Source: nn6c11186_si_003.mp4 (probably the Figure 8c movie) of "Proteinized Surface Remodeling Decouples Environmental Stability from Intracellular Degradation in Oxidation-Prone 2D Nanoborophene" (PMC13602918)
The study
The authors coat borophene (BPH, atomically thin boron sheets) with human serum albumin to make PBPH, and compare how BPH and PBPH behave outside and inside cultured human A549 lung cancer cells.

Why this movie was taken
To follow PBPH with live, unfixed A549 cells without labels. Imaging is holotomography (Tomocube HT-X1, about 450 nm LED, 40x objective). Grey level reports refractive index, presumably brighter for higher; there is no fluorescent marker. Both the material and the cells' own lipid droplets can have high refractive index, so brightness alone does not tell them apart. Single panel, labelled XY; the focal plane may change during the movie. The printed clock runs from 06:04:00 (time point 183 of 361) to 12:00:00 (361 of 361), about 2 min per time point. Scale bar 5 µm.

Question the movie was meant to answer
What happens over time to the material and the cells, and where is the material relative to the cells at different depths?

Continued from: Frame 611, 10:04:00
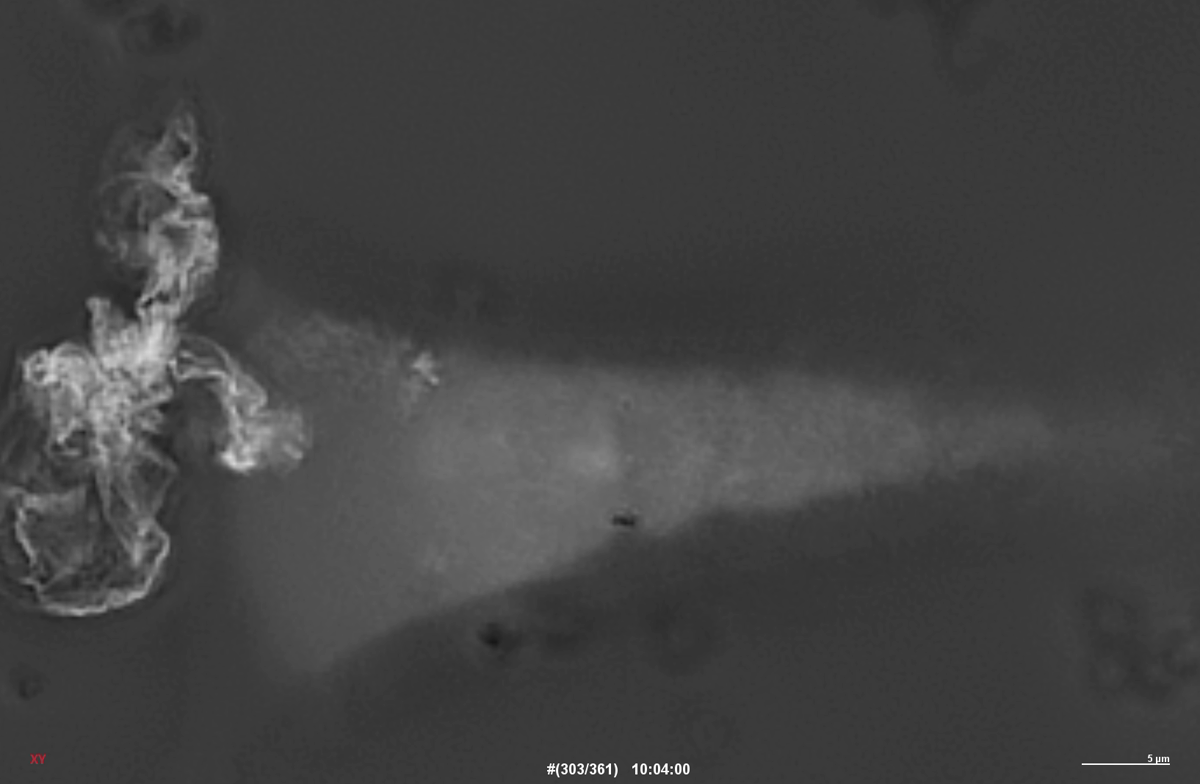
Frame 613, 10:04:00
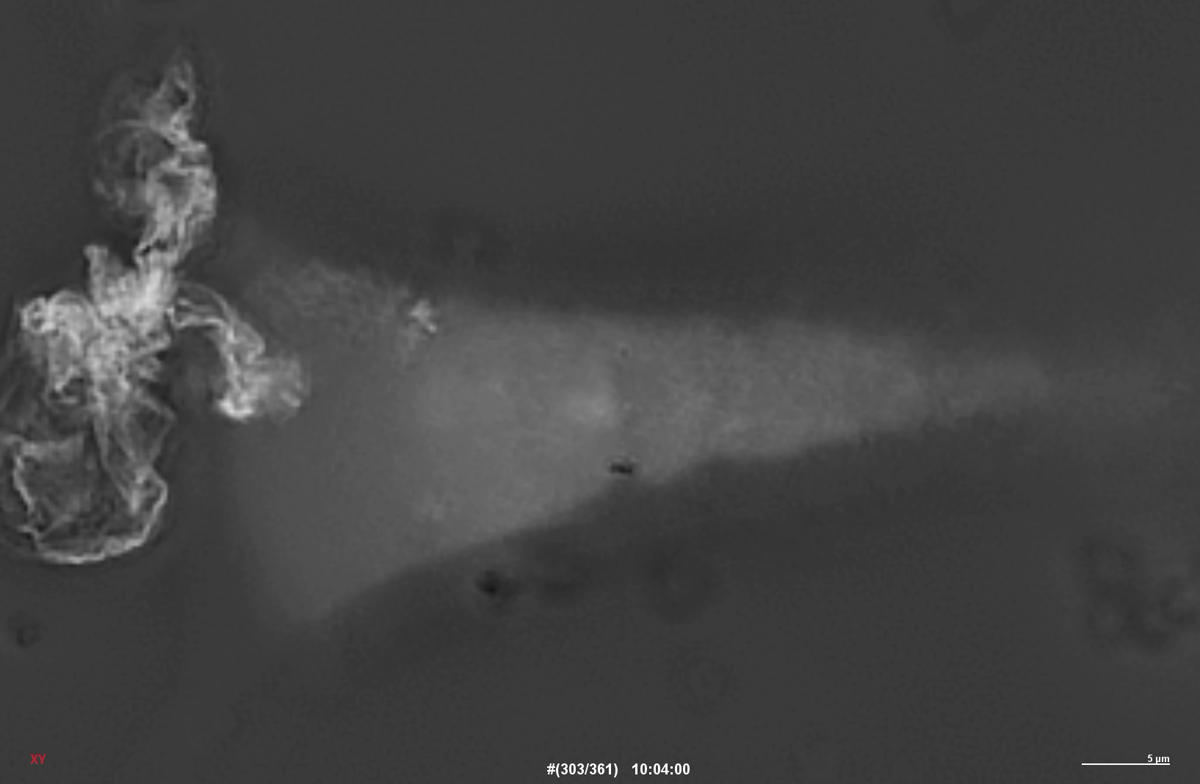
The system did not change over this interval: the clock stays at 10:04, and the A549 cell, the folded mass and the particles around them all shift about 3 µm together as the view slides. This is neither migration nor carriage of material by the cell. The mass's open lobe, the branch and the inner shoulder patch keep their form and spacing, so the optical section also appears unchanged.

The still moment does show how the pieces are arranged. The branch ends in a dense edge with a hazy, fan-like fringe that overlaps the cell's dim shoulder margin in this plane, where PBPH sheets, if that is what they are, could lie against the membrane. Faintly textured cell surface, possibly blurred microvilli or membrane folds, runs along the shoulder toward the small, sharper patch. That patch probably sits on the surface, but one plane cannot show whether membrane wraps it or the branch tip, so uptake remains unproven.

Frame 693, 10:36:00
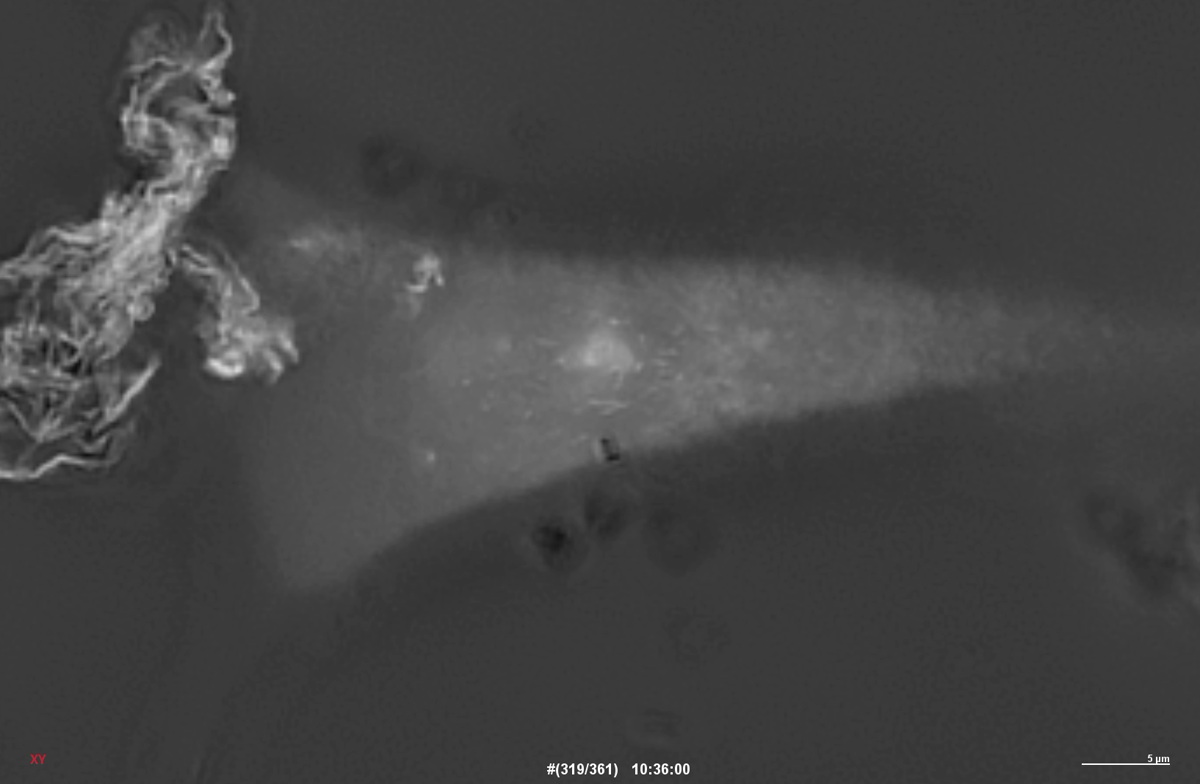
The A549 cell's upper surface is still active, and the folded mass, probably PBPH, flips between two shapes. Its free lobe is tangled at 10:10, open at 10:16 and tangled again by 10:32. It tangles both with and without the cell's surface ridges in focus, so depth alone does not explain the flips. Passive sheets hinged near the upper coil and pushed by moving medium could do this. The branch to the shoulder keeps its reach, ending in frayed, finger-like folds, with no visible engulfment.

At 10:20 the cell slice narrows and dims, then by 10:26 ridges, the nucleolar haze and both shoulder patches sharpen together, so the section probably rose and dropped. Their return supports depth, not uptake, as the cause of the earlier loss. The textured surface clump returns too, about 11 µm from the nucleolar haze and no farther than at 10:04, so its drift has stalled. The dark speck sits at the cell's opposite contour. The ridges, many along the cell's long axis, change arrangement, as microvilli or membrane folds would.

The smooth lower margin also returns, so I correct my suggestion of membrane reshaping: the stepped contour was probably depth. I see no blebbing.

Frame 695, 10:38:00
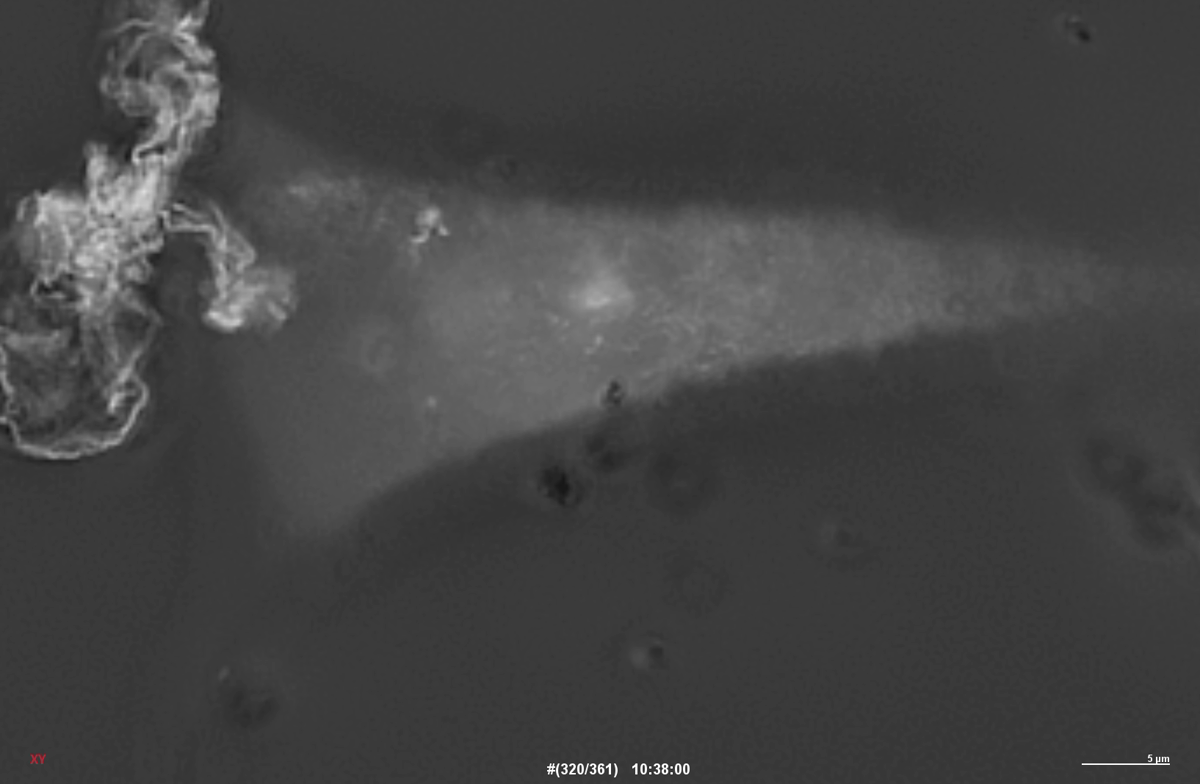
The folded mass, probably PBPH, reopens its far lobe within two minutes while the A549 cell keeps its spread shape. After allowing for a sideways slide of about 3 µm in the view, the lobe's lower rim has swung roughly 1.5 µm away from the branch and smoothed into a continuous curved edge. Tangled sheets have gathered into a compact knot near the branch's root, and the upper coil has bent slightly. This is another reversible flop, as expected of passive sheets in moving medium, with the knot probably near the hinge.

The branch tip keeps nearly the same distance from both shoulder patches, again consistent with tethering. Its finger-like folds blur into a hazy fan while the dense edge stays sharp, so the fringe has probably tilted or moved in depth; this is not evidence of engulfment.

The nucleolar haze persists below the surface, but the short straight ridges beside it give way to fine dots, probably rearranging microvilli or membrane folds. I see no blebbing.

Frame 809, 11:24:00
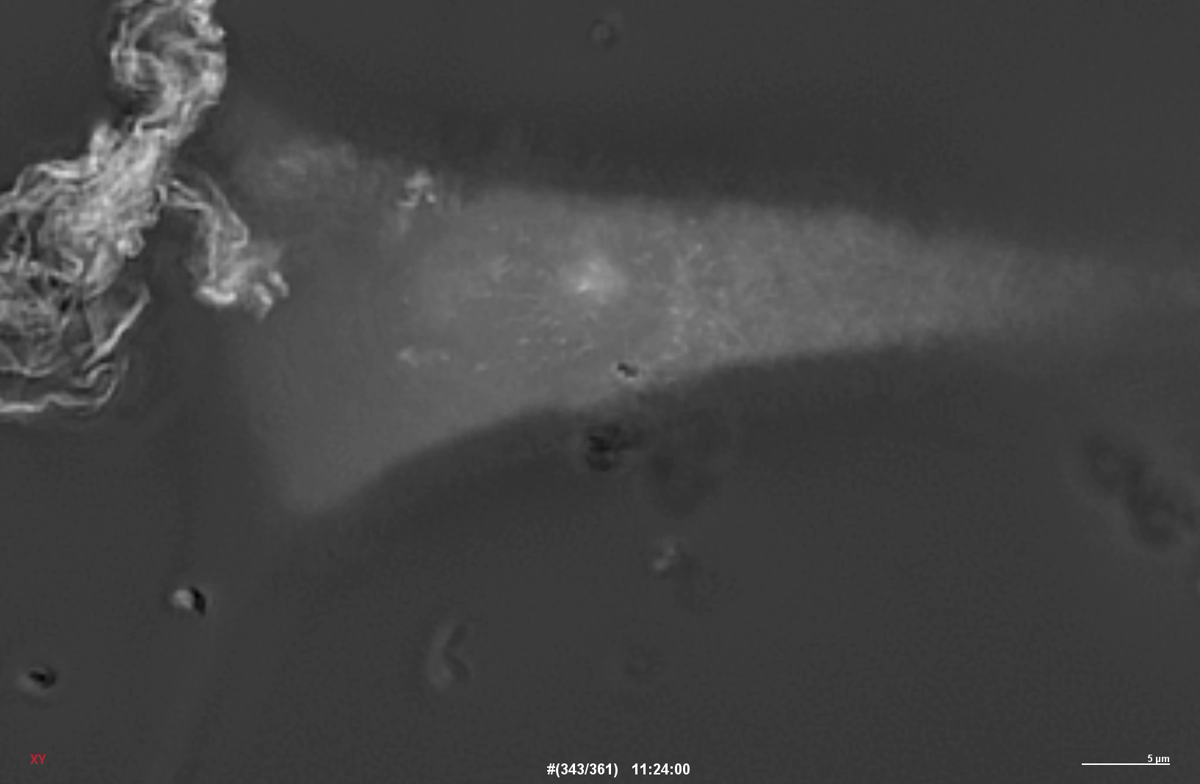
The A549 cell stays spread with an active surface while the folded mass, probably PBPH, keeps switching between two shapes. Its far lobe is tangled at 10:44, open at 11:02, tangled at 11:08, open at 11:16 and tangled again by 11:24. Each state returns with almost the same creases while the cell surface keeps similar focus, so a sheet stack snapping between two folded positions around its hinge fits better than random flopping. Medium movement or stage motion may drive it.

From 10:40 to 10:48 a lower section sharpens the cell's ridges, both shoulder patches and the nucleoli together. The haze resolves into the triangular nucleolus seen early on, with its smaller neighbours beside it, so the nucleus is still intact. It now lies roughly 5 µm farther from the branch than at 07:30, so the nucleus has probably shifted toward the long process. The outer patch resolves into thin creases like those of the mass, making surface-bound PBPH plausible, though membrane folds remain possible. Their later fading is therefore not uptake.

The branch tip keeps its reach, and its finger-like folds sharpen again by 11:24, consistent with tethering. I see neither engulfment nor blebbing.

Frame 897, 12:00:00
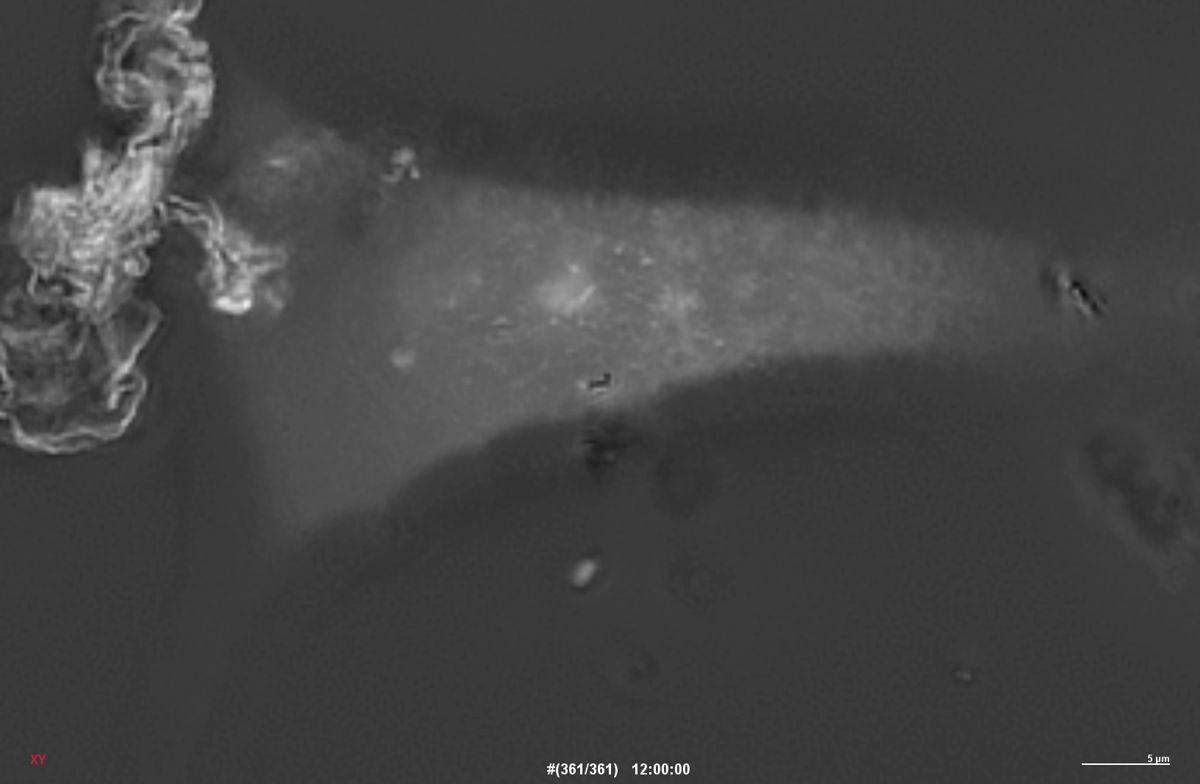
The A549 cell ends the recording spread, with its surface still moving, while the mass, probably PBPH, keeps flipping its free lobe. The lobe is open at 11:40, tangled at 11:42, open at 11:50, tangled at 11:54 and open again by 12:00, passing through half-open shapes between. The two-state switching therefore continues to the end, driven most simply by moving medium. A loose creased fragment about 10 µm long drifts below the lobe at 11:42, passes the cell's trailing corner at 11:44 and is gone by 11:48; the cell does not capture it.

On the cell, the inner shoulder patch creeps about 2 µm toward its margin relative to the branch tip, mostly after 11:36, while the nucleolus eases back 1-2 µm toward the mass. The textured clump and the dark speck, both probably on the surface, keep nearly constant distances from the nucleolus, so their long drift has stopped. Short ridges give way to dots, probably rearranging microvilli. The branch tip stays near the shoulder but does not follow the patch, so tethering to that same piece of membrane looks less likely. I see no engulfment, blebbing or rounding; in this plane most of the PBPH-like material remains outside the cell, and uptake at other depths is unresolved.

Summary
This A549 cell stays spread and polarised from 06:04 to 12:00. Its ruffled process tip captures a clump of substrate material, probably PBPH, between 06:06 and 06:12. The clump moves inward about 8 µm by 06:20 and about 13 µm by 06:44. It then continues as a dark speck, on or just under the upper membrane, to the nuclear region by about 08:10-09:00. Dense round granules, probably lipid droplets, also string out toward the cell body by 06:18. The section then rises through an intact nucleus (06:26-06:44) to the upper surface, so the granules' disappearance is not clearance.

From about 07:30, short ridges, probably microvilli or membrane folds, keep rearranging there. A small textured clump glides across the surface above the large nucleolus (07:34-10:04) and then stalls, while the inner shoulder patch creeps toward its margin; cortical actin flow could carry both. Beside the cell, a folded aggregate, probably PBPH, keeps a branch near the shoulder while its free lobe opens and tangles repeatedly from 08:12 to 12:00. I saw no division, blebbing or rounding.

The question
The movie answers the question partly. Low in the cell (06:04-06:26), small clumps lie on the substrate, and one is gathered by the tip ruffle and carried inward. This is the clearest cell-material interaction here; whether membrane closed around the clump is not shown. At upper levels (08:10, 09:34, 10:36 and 12:00), small items sit on or just under the membrane, and the large mass stays outside the cell, beside its shoulder. The mass's identity is uncertain: in other PBPH recordings of this study the material appears as small, dark-cored clumps rather than bright creased sheets, so cell-derived debris is possible, although loose creased sheets also drift past at 08:26 and 11:42. The mass changes shape but is not visibly engulfed or degraded, and the cell shows no gross injury over these six hours. Whether the dense granules at 06:04 include PBPH is unresolved. The first six hours and an untreated control are not shown.

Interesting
1. The tip ruffle captures a clump and the cell carries it inward at about 0.6 µm/min (06:06-06:20). I am confident in the capture and movement, less in whether it was internalised or rode the surface. Labelled albumin, a membrane dye and volumetric tracking, with and without a macropinocytosis inhibitor such as EIPA, would decide.

2. A textured clump crosses the area above the nucleolus and moves on to about 11 µm beyond it (07:34-10:04), and the inner patch creeps roughly 4 µm toward its margin relative to the branch tip (08:10-12:00). Cortical flow may transport bound material without engulfing it. The motion is fairly clear; the cause is a guess, because surface tilt and a nuclear shift of about 5 µm contribute. Labelled actin, with and without blebbistatin, would test it.

3. The mass's lobe flips reversibly between two shapes (open 11:16, tangled 11:24, open 11:40, tangled 11:54, open 12:00) while its branch stays near the cell. The branch may be tethered and the lobe hinged. The shape changes are clear; the tethering is a guess. Controlled flow, cell-free aggregates and albumin-receptor blocking could separate medium movement from adhesion.

